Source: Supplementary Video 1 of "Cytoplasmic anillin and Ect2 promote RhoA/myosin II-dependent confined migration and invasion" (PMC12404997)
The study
The authors film cancer cells moving through narrow microfabricated channels, gels and living tissue, and test what anillin and Ect2, two proteins known from cell division, do in non-dividing cells. Earlier work described anillin as mainly nuclear in interphase; it can bind actin, myosin, RhoA and the plasma membrane.

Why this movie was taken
It is one of four recordings (Videos 1-4) of human HT-1080 fibrosarcoma cells at and inside collagen I-coated PDMS confining channels (about 10 µm wide, 3 µm high), with serum in the top well as attractant. No drug treatment is stated. Live confocal imaging; two panels side by side show the same field. Left, green, 'GFP-ANLN': GFP-tagged anillin. Right, cyan, 'Actin': filamentous actin labelled with SPY650-FastAct. Exposure was raised uniformly so that weak signal shows. The printed clock runs from 00:00 to 01:44, probably hours:minutes (units are not printed), about 2 min per distinct frame. Scale bar 10 µm.

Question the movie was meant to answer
Where are anillin and actin in the cell as it meets and moves through a confining channel, and how do their distributions compare over time?

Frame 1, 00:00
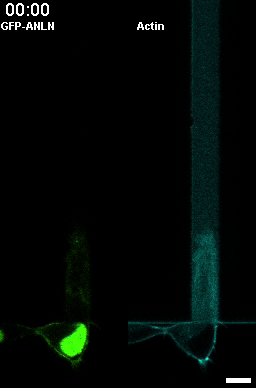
A fibrosarcoma cell is partway into a channel: its leading protrusion is inside, while its nucleus and cell body are still in the open space outside. To follow, it must squeeze its largest, stiffest organelle under a roof about 3 µm high. Migrating cells generally do this by combining actin-driven protrusion at the front with actomyosin contraction of the cortex, the filament layer beneath the membrane, which RhoA promotes. Anillin can link actin, myosin, RhoA and membrane, as it does in the cytokinetic furrow, but in interphase it is mostly held in the nucleus. The movie asks whether some of it works at the cortex of a non-dividing cell, and where.

Here the nucleus holds most of the GFP-anillin, and its tapered end points at the entrance. A smaller pool outlines the unconfined cell body, matching the actin-rich cortex there and at the pointed rear, so anillin is already partly cortical. The protrusion reaches roughly 35 µm into the channel, filling its width; it contains abundant actin but only faint, patchy anillin. Anillin therefore does not simply follow actin. The weaker, even actin-channel signal ahead of the cell is probably dye on the channel walls. A neighbour touches the cell's side.

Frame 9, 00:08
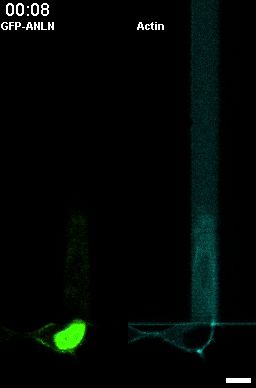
The cell is committing to the channel front first: the protrusion lengthens by roughly 6-7 µm, mostly in the first six minutes, and the unconfined rear shortens only after about 00:04. This order suggests that actin assembly extends the front, then actomyosin contraction draws the rear in, although myosin is not imaged. The nucleus has turned and become more compact, and its leading end now just crosses the entrance; its bulk remains outside.

Actin concentrates at the retracting rear tip and at the entrance corner beside the nucleus, possible sites of contraction or anchorage. Anillin still lines the unconfined body, mainly in broken stretches toward the neighbour, while its faint patches inside the protrusion have become more diffuse. The growing front therefore does not accumulate anillin, favouring a role in the cortex outside the channel over one in protrusion. The nucleus still retains most of the anillin, with no obvious leak, and small dark areas within it are probably nucleoli.

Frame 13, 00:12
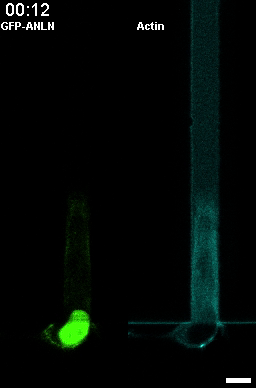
The nucleus is now being forced into the channel. Its leading end bulges about 5 µm past the entrance as a rounded lobe, mostly after 00:10, while the wider part stays outside. The lobe gives less GFP-anillin signal than the part behind it, with the step at the entrance. Flattening under the low roof probably leaves less labelled nucleus in the light path; anillin loss is not needed to explain this.

The cell body rounds up against the entrance as its link to the neighbour thins and largely disappears, and its pointed rear is drawn in. A bright actin patch persists at the rear edge, so cortical contraction may be pushing the nucleus forward, although pull from the front could contribute. The protrusion also extends by roughly 5 µm.

Anillin still marks the retracting side outside, but now also faintly lines the protrusion's side edges. This weakens my earlier restriction of cortical anillin to outside the channel, although sharper focus may help reveal it.

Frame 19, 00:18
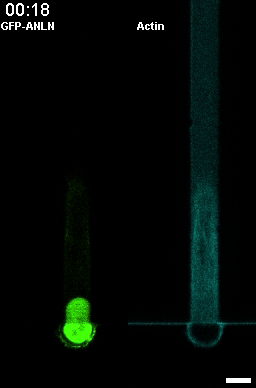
The cell is now pressing its nucleus into the channel from behind a rounded, apparently contracting rear. The nuclear lobe has doubled its reach to about 10 µm and nearly fills the channel's width. The back of the nucleus barely advances, so the organelle is realigning and elongating through the entrance rather than sliding in whole.

The cell body loses its side extension by 00:14 and then becomes a smooth cap, as expected of a cortex under fairly even tension around a pressurised interior. The bright rear actin patch fades into a more uniform rim, which favours contraction spread over the cap over one local pulling site. Anillin surrounds this cap in a beaded, partly double line, perhaps where shrinking membrane folds or blebs.

Inside, the protrusion gains roughly 6-8 µm and contains lengthwise actin streaks, yet its anillin edges stay faint. Cortical anillin is therefore strongly biased toward the unconfined rear, though not exclusive to it. The nucleus shows no obvious anillin leak.

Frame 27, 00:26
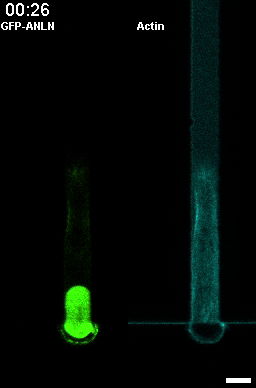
The nucleus is now moving as a whole as well as stretching. Its leading end reaches about 15 µm into the channel, a steady gain of roughly 5 µm, while its back edge follows by about 2 µm. Dark areas, probably nucleoli, shift from the outer part into the confined part, so nuclear contents are passing the entrance.

The rear cap flattens more slowly, and the gap behind the nucleus widens slightly. The rear cortex is therefore not simply shoving the nucleus by contact; cytoplasmic pressure from its contraction, pull from the front, or both could move it. Beaded anillin still lines this cap.

In the protrusion, actin gathers into a bright cable along one side, bowed slightly off the wall as if under tension, and anillin marks the same line. The front gains several micrometres and acquires small actin spikes with faint anillin. This weakens my view that the growing front lacks anillin, although the rear still has far more. The nuclear lobe's leading end has brightened, which argues against lasting anillin loss there.

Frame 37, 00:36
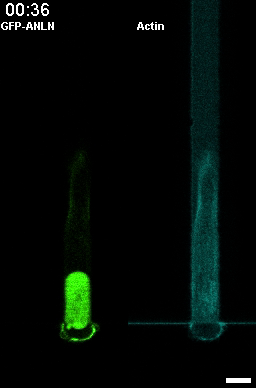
The cell has now brought nearly all of its nucleus into the channel. The leading end gains almost 6 µm, reaching about 20 µm inside, and the back edge follows by about 4 µm, so the nucleus now travels mostly as a unit with little further stretching. The brighter outer portion shrinks away and GFP-anillin becomes more even along the nucleus, supporting my view that the step at the entrance reflected thickness rather than lost protein.

The rear cap retracts only 1-2 µm, so the gap behind the nucleus roughly doubles. Cytoplasm fills this gap, consistent with pressure from rear contraction or pull from the front; direct shoving is unlikely. Anillin at the cap goes from beaded to a brighter, more continuous line while the actin rim does not brighten, so anillin is enriched there beyond what actin predicts. A small loop beside the cap may be a bleb.

The front advances several micrometres but tapers away from one wall. The actin cable follows this inward-moving edge with faint anillin, suggesting a tensed lateral cortex.

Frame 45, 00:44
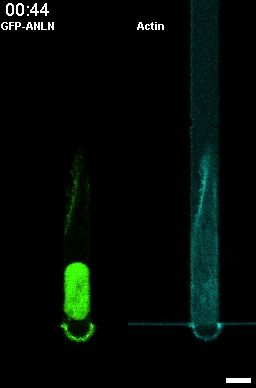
The nucleus completes its entry: front and back each advance about 3.5-4 µm with no further stretching, and the back clears the entrance by about 00:42. The front gains at most 1-2 µm and the rear cap's tip barely moves, so the nucleus is travelling forward within the cell. The space behind it lengthens to roughly 8 µm, which weakens simple rear squeezing and makes pull from the front more plausible. Still, a cap losing unseen height could supply pressure.

The cap narrows into a semicircle, probably under continued cortical tension. The side loop is gone by 00:38, as a retracting bleb would be. Anillin ends sharply at the entrance corners, where actin also brightens, and the actin rim now strengthens too.

In the protrusion, actin and anillin brighten together on the edge peeling off the wall, beaded from 00:38 and then more continuous, while faint anillin loops, probably blebs, swell from it. Anillin can therefore build up inside the channel, apparently at cortex withdrawing from the wall. A small anillin-rich knob is visible against the back corner of the nucleus at 00:40-00:42 and could be a nuclear bleb. The nucleus otherwise shows no obvious anillin loss.

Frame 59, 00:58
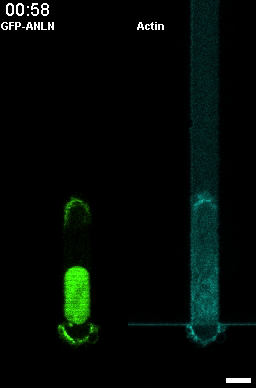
The cell reverses its advance: its leading protrusion collapses about 16-18 µm toward the nucleus, at roughly 1.5 µm per minute until about 00:54 and more slowly after. The peeled edge shortens, and by 00:54 a rounded cortical cap closes the channel-side end. Anillin and actin both trace this cap, with anillin reaching further along its sides and actin patches, probably retraction remnants, beyond it. The front had little anillin while extending and gains it while withdrawing, so anillin apparently marks retracting, contractile cortex. The rear cap keeps most of its anillin, so this is an addition at the front rather than a switch from one pole to the other. The peeling I read as lateral tension was probably the start of this retraction.

At the entrance, the anillin and actin line briefly breaks at a bulge at 00:46, reseals by 00:48, and blebs multiply from 00:50. Pressure from the collapsing front probably inflates them as membrane lifts off the cortex; their rims carry only faint anillin. The nucleus stalls, then slides back about 2 µm from 00:50 as the cap moves outward by 1 µm or less. Pull from the front has probably been lost, and the cell may be backing out. The nucleus stays anillin-rich, and the small knob stays at its back corner.

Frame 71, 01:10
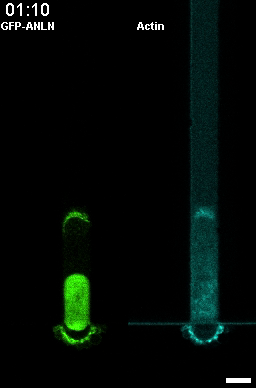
The cell is now backing out, carrying its nucleus with it. The channel-side cap withdraws another 5 µm or so, much more slowly than before. The nucleus slides back about 3 µm without changing length, so its back end re-emerges past the entrance. That end looks brighter by 01:08, supporting thickness as the cause of the earlier brightness step.

The outer cap's tip ends almost where it began, so the gap behind the nucleus shrinks from about 8 to 4-5 µm. Contraction in the channel probably drives cytoplasm and nucleus outward, with blebs and unseen height taking up volume. The outer cortex opens at its tip at 01:00, breaks down along one side at 01:02, only partly reforms by 01:04 and breaks again at 01:06, suggesting repeated rupture and repair under pressure. From 01:08 an unbroken rim is back although blebs still surround it, and its actin is nearly twice as bright as at 00:58, with anillin brighter too. The cell thus seems to reinforce its outer cortex while reversing; bleb rims stay faint.

Anillin in the channel narrows to a bright arc at the withdrawing tip, overlapping actin. Because the nearly stationary outer cap is also rich in anillin, contractile cortex fits better than retraction alone.

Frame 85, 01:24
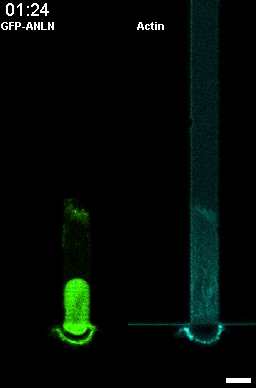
The cell stops backing out and begins to push into the channel again. Its nucleus slides outward by another 2 µm or so, then halts at about 01:16-01:20. Meanwhile the channel-side cap creeps back by only about 1 µm and flattens. At 01:20 its anillin-actin arc loosens and membrane bulges ahead of it on one side, reaching about 4-5 µm forward by 01:24. Small anillin-rimmed loops along the arc look like blebs, so weakened cortex probably yields to internal pressure there, although renewed actin-driven protrusion could also contribute. Anillin there becomes dimmer and scattered, while actin fades to a diffuse arc, fitting a link between anillin and contractile cortex.

The outer cap does the opposite: by 01:24 blebs have dwindled and anillin consolidates into a smoother, continuous line, while actin stays brightest at one entrance corner. The balance of contractility may be shifting further toward the rear. The nucleus remains anillin-rich, and its re-emerged end is brighter from the entrance outward, again consistent with greater thickness.

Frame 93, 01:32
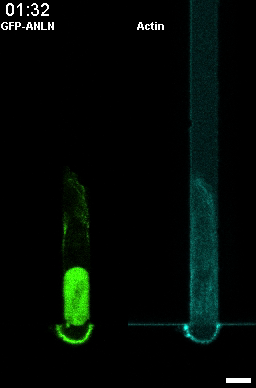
The cell resumes its advance and carries its nucleus back into the channel, so the backing-out I described was a temporary reversal. The front restarts from one side and gains roughly 11 µm, with a jump by 01:28 led by small rounded bulges, as in bleb-like expansion. The nucleus follows faster after 01:26, moving about 4-5 µm without obvious stretching. Its brighter outer end fades on re-entry, again favouring thickness over anillin loss.

At the front, the old anillin cap stretches into a beaded, oblique line and dims, while actin forms a clearer curved margin. A cortex reassembling under bulging membrane or renewed actin-driven protrusion could explain this. Anillin also brightens along the side edges behind the tip, close to or just behind where the old cap stood, so some may be cap cortex left behind as the front moves on; local tension is another possibility.

The outer cap's anillin breaks into beads at 01:26, then becomes smoother, continuous and brighter as the blebs disappear. Its tip hardly moves, so the gap behind the nucleus nearly doubles to about 7 µm. Anillin is thus more strongly rear-biased during advance, but frontward pull or cytoplasmic pressure, not direct shoving, must move the nucleus.

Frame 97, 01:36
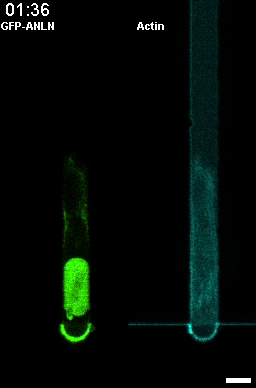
The cell keeps advancing, and its outer rear now contracts along with it. The front gains roughly 6 µm, and the nucleus glides about 3.5-4 µm deeper without stretching, so its back end clears the entrance again. The cap, whose tip had been stationary, draws in by about 1 µm and narrows from roughly 15 to 12 µm. Its anillin forms a brighter, smoother band, while the clumped actin at one entrance corner compacts into the rim. This fits a contracting actomyosin cortex pushing cytoplasm forward. The gap behind the nucleus still widens to about 10 µm, so the cap cannot be shoving it directly, and pull from the front may contribute.

Inside the channel, anillin at the tip stays faint and one bright side edge dims, which strengthens the rear bias. The side anillin shifts forward by only a few micrometres or less, remaining near the old cap's position while front and nucleus move on. It is therefore not carried with the leading edge and may be cortex held at the walls.

The small anillin-rich spot I called uncertain travels with the back of the nucleus and now stands out as a knob, probably a nuclear bleb or micronucleus. The nucleus shows no obvious anillin loss.

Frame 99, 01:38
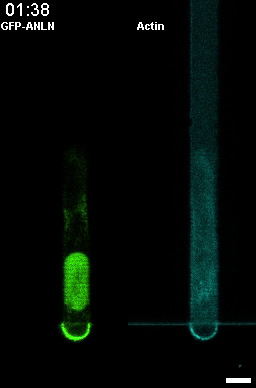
The cell keeps advancing, front first. In two minutes the protrusion gains about 3-4 µm and the nucleus glides about 2 µm deeper without changing length. The outer cap draws in by no more than about 0.5 µm, so the gap behind the nucleus grows to nearly 12 µm. The cap again cannot be pushing the nucleus by contact; forward pull or cytoplasmic flow driven by cortical contraction remains possible.

The bright actin clump at the entrance corner is gone, leaving an even actin rim matched by continuous anillin. Tension may now be spread around the cap, as in the earlier entry. At the front, anillin is only a faint haze, and along the sides it turns speckled but stays near its earlier place in the channel, so the rear bias persists.

The knob behind the nucleus is no longer distinct, and a weak anillin haze appears between nucleus and cap. A focus shift, suggested by the softer, dimmer nucleus, could explain both by hiding the knob and catching cortex near the roof or floor, so neither the knob's reabsorption nor nuclear rupture can be inferred. The nucleus remains strongly anillin-rich.

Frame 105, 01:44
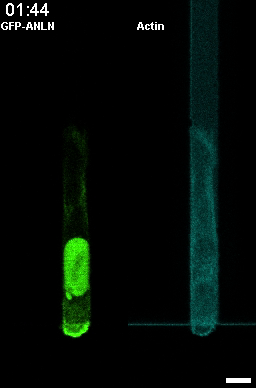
The cell ends the movie still advancing, its body almost wholly inside the channel. The front gains roughly 8-9 µm, mostly after 01:40, and the nucleus glides about 6 µm deeper without stretching. The outer cap draws in only about 1.5 µm while narrowing and flattening, so the gap behind the nucleus reaches about 16 µm, again excluding direct shoving.

Anillin still favours this cap, but by 01:44 it becomes a thicker, uneven band as the actin rim dims. The anillin haze behind the nucleus strengthens too, yet it is weakest beside the nucleus and rises steadily toward the cap. Cortex caught near the roof and floor, as the cap flattens or focus shifts, fits this better than nuclear leakage; actin also rises near the entrance by 01:44, and the cytoplasm just ahead of the nucleus shows no similar increase. With no nuclear-integrity marker, leakage is not excluded.

At the front, actin forms a slanted arc with only faint anillin. The side anillin has drifted only a few micrometres, so the nucleus is closing on it. The knob reappears at 01:40 and looks nearly separate by 01:44, so it had probably just left focus.

Overall, the rear cap carried anillin throughout, strongest during the final advance; reversal added a second pool at the front, which weakened when the front advanced again.

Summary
A fibrosarcoma cell enters a channel by extending an actin-rich front and bringing its nucleus in behind, while an anillin-lined rear cortex, probably contractile, rounds up outside. At 00:00 the protrusion is already inside and the nucleus outside. By 00:18 the rear is a rounded cap and the nucleus is elongating through the entrance, which it clears by about 00:42. From 00:44 to 00:58 the front collapses by 16-18 µm into a rounded anillin-actin cap while the outer cap blebs. The nucleus slides back about 7 µm between 00:50 and 01:18. From about 01:20 the front bulges and re-extends, the frontal anillin cap breaks up, and the rear cap becomes smooth and continuous (01:32). By 01:44 the body is almost wholly inside, with the nucleus well clear of the rear. Actomyosin contraction and cytoplasmic pressure, perhaps with pull from the front, could explain these movements, but myosin, RhoA and force were not measured.

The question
The movie answers the location question clearly for this cell, but the mechanism only partly. Anillin stays mostly nuclear, with a smaller cortical pool. That pool lines the unconfined cortex during entry (00:00, 00:18), occupies both poles after the front collapses (00:58), and is strongest at the rear during re-entry (01:32, 01:44). The rear never loses it for long; the front pool comes and goes. Actin overlaps anillin at the caps but also fills the protrusion, where anillin is mostly faint, so anillin marks only part of the actin cortex. The link to contraction is inferred. One cell, one optical plane, tagged protein, a partly saturated nucleus and no nuclear-integrity marker limit generality and could hide a small nuclear release: faint anillin just ahead of the nucleus roughly doubles between 00:44 and 01:44, for reasons the movie cannot settle.

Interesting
1. Frontal anillin builds up as cortex peels from the wall (from 00:38) and collapses into a cap (00:58). On re-extension the cap breaks up, and side patches near its old position drift only a few micrometres while the front moves on about 18 µm (01:32-01:44). Anillin could follow contractility, or free, curved cortex, and part of it may stay held at the walls; I am confident of the pattern, not the cause. Imaging myosin and RhoA activity, locally changing RhoA activity, and photobleaching the side patches would help separate these.

2. The nucleus travels away from the rear cap, leaving a gap of about 16 µm by 01:44. Direct shoving is therefore unlikely, but pressure and frontward pull remain possible; in cancer cells crossing hydrogel channels, rear pushing is inferred to add to frontal pulling as confinement increases [PMC11338266]. Cutting the front or rear cortex by laser, disrupting nucleus-cytoskeleton linkers, and tracking cytoplasmic particles would distinguish them.

3. An anillin-rich knob accompanies the back of the nucleus (clear from 00:40, nearly separate at 01:44). It is probably a nuclear bleb or micronucleus, with moderate confidence. It may predate entry, because the saturated nucleus outside would hide it. Three-dimensional imaging of DNA, lamin and a nuclear-integrity reporter from before entry would test whether confinement produces it.

